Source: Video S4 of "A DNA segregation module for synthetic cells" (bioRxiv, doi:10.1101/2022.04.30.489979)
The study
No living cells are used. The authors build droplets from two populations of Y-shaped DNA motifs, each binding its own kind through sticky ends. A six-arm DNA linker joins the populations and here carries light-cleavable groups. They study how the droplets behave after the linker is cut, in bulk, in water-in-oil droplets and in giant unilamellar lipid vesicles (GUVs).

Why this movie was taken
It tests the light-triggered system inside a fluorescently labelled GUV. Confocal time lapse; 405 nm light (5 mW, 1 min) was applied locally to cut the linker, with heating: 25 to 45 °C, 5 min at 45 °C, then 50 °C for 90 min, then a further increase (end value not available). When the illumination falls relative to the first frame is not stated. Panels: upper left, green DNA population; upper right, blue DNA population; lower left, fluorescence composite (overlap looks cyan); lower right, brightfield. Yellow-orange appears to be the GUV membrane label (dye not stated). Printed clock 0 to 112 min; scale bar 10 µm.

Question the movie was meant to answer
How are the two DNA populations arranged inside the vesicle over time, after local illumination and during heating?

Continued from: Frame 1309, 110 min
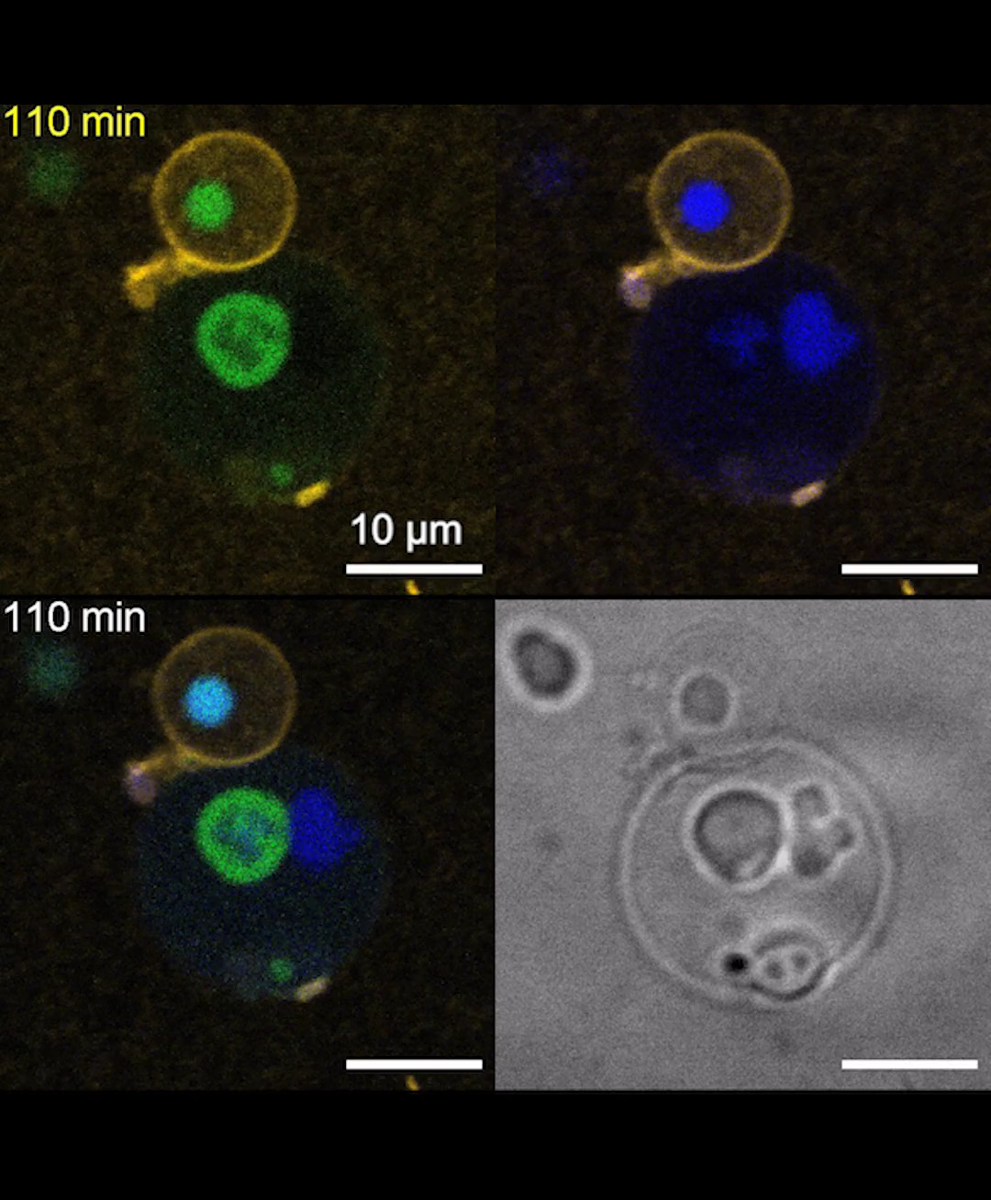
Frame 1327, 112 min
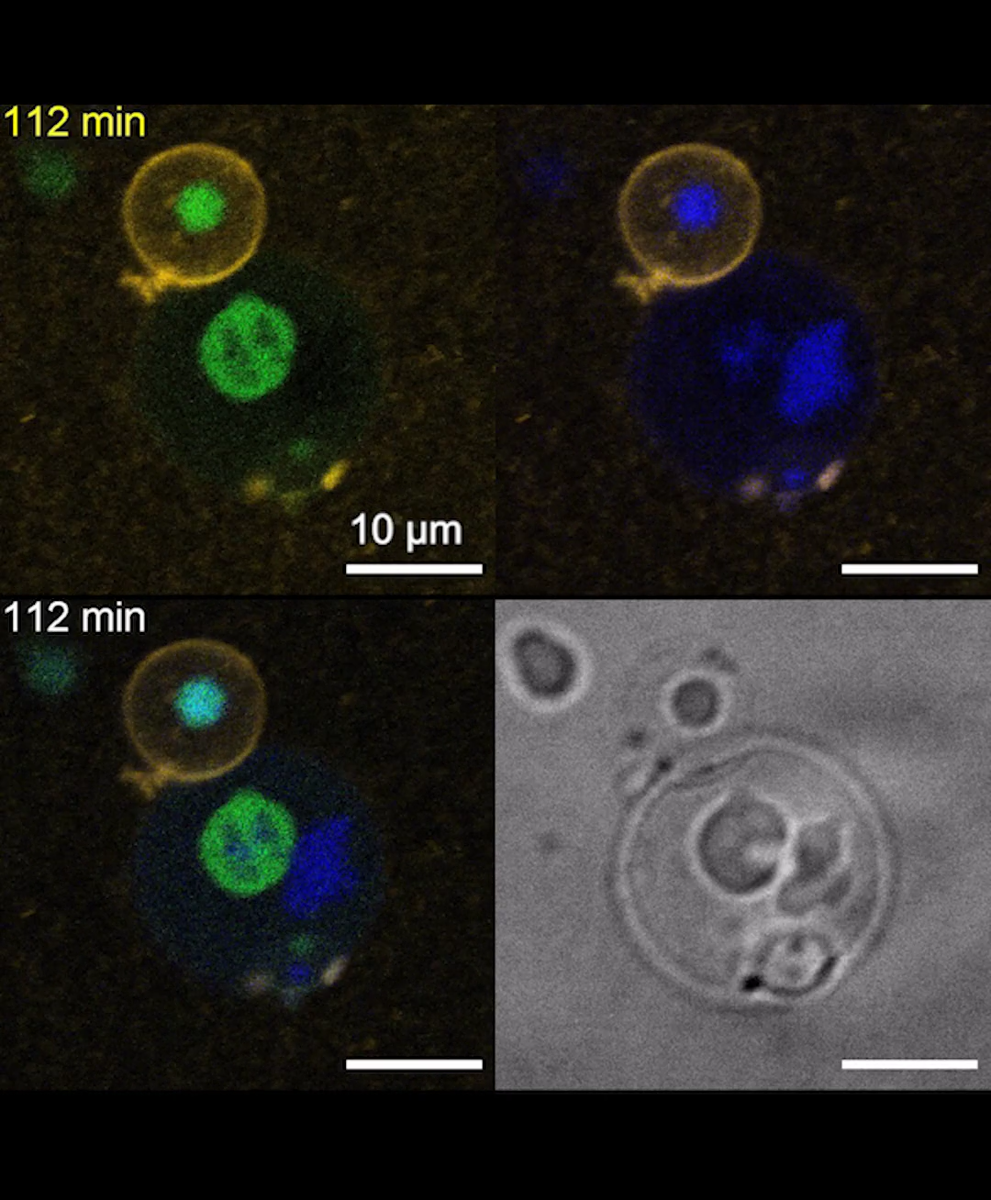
The first-population core ends the movie as a rind around an interior still holding second-population pockets. The trapped second-population patch turns from a star to a curved arc by 111 min, then appears as smaller, fainter patches that partly match several distinct gaps in the core at 112 min. Changing sections through connected pockets could explain those shapes, though rearrangement of the heat-softened network could contribute. The rind itself lasts: in each section the first population forms a nearly continuous edge, mostly poorer in the second population than the lumen is. It probably slows the escape of the trapped DNA.

The outer second-population lobe slides along the core's flank and stretches to roughly 8 by 5 µm, with an angular outline. It stays deformable yet attached, probably through residual linker or weak attraction.

In the small vesicle, spots of each population now lie about 2 µm apart, while the neighbouring vesicle's compact condensate remains mixed. That contrast still suggests linker cleavage matters beyond warming, although its light history is unknown. The large vesicle remains intact, with demixing advanced but incomplete and neither condensed phase fully dissolved.

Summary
Two DNA populations bind their own kind through sticky ends, while a six-arm linker bridges them into one mixed condensate. Cutting the linker should favour sorting, and heat should let motifs rearrange. At 0 min both populations overlap in an approximately 8 µm body inside an intact 19 µm vesicle. From about 4 min it swells to 9 µm, and the second population then dims faster than the first. Sorting appears at the edge by 6 to 10 min. By 24 min a mixed core carries first-population satellites, with second-population DNA between them. From about 50 min the core demixes from its surface inward: its rind loses the second population, while interior spots of the two separate. It narrows to about 7 µm by 87 min and brightens for the first population. The second forms a haze and loose cloud (63 min), then an attached, deformable lobe (93 min). Trapped pockets coarsen from about 96 min, and the lobe ends enlarged but still attached (112 min). Tumbling and focus make some rearrangements uncertain.

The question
The movie partly answers the question. The arrangement is clear: the populations begin mixed (0 min), sort at the rim (24 min), and become a first-population core with a second-population lobe (93 min). They end as adjoining domains, with second-population pockets inside the core (112 min). Demixing is advanced but incomplete, inside an intact membrane. The cause is less clear, because the frames mark neither light nor temperature. If heating began at clock 0, 45 °C falls just before the swelling, the 8 to 10 min recording break at the step to 50 °C, and the detection change at 98 min near the final warming. The neighbouring vesicle and a blurred outside body stay mixed (112 min), which suggests warming alone is insufficient, but their light history is unknown. In the paper's companion vesicle movie (Video S3), segregation went further, to two rounded droplets. One optical section cannot give the full three-dimensional layout.

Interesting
1. The populations respond unequally: the first compacts and gives only a faint haze, whereas the second forms a stronger haze and a loose lobe. Its sticky ends may melt at a lower temperature. In other Y-motif droplets, 6-base ends differing only in sequence gave transitions from 43 to 49 °C [PMC10044877]. In Video S3 the second population fills the lumen, then condenses again from about 39 min. I am fairly confident of the inequality, less of its cause. Melting curves and swapped dyes would test it.

2. Demixing runs from outside in. By about 63 min the core's surface layer holds no more second-population signal than the lumen, yet the interior keeps pockets to 112 min. The first-population rind may trap them kinetically. I am fairly confident of the depleted rind and moderately confident of trapping. Three-dimensional stacks, longer incubation and photobleaching recovery would test it.

3. The large vesicle's membrane label nearly vanishes by 97 min, while the late-arriving neighbour's is bright. Repeated imaging probably bleached it, so this says little about the cutting light; the small attached vesicle, in the same field, kept a brighter rim. I am fairly confident of the fading, but not of linker state. Illuminating one of two tracked vesicles at identical temperature, with an uncleavable-linker control, would separate light from heat.

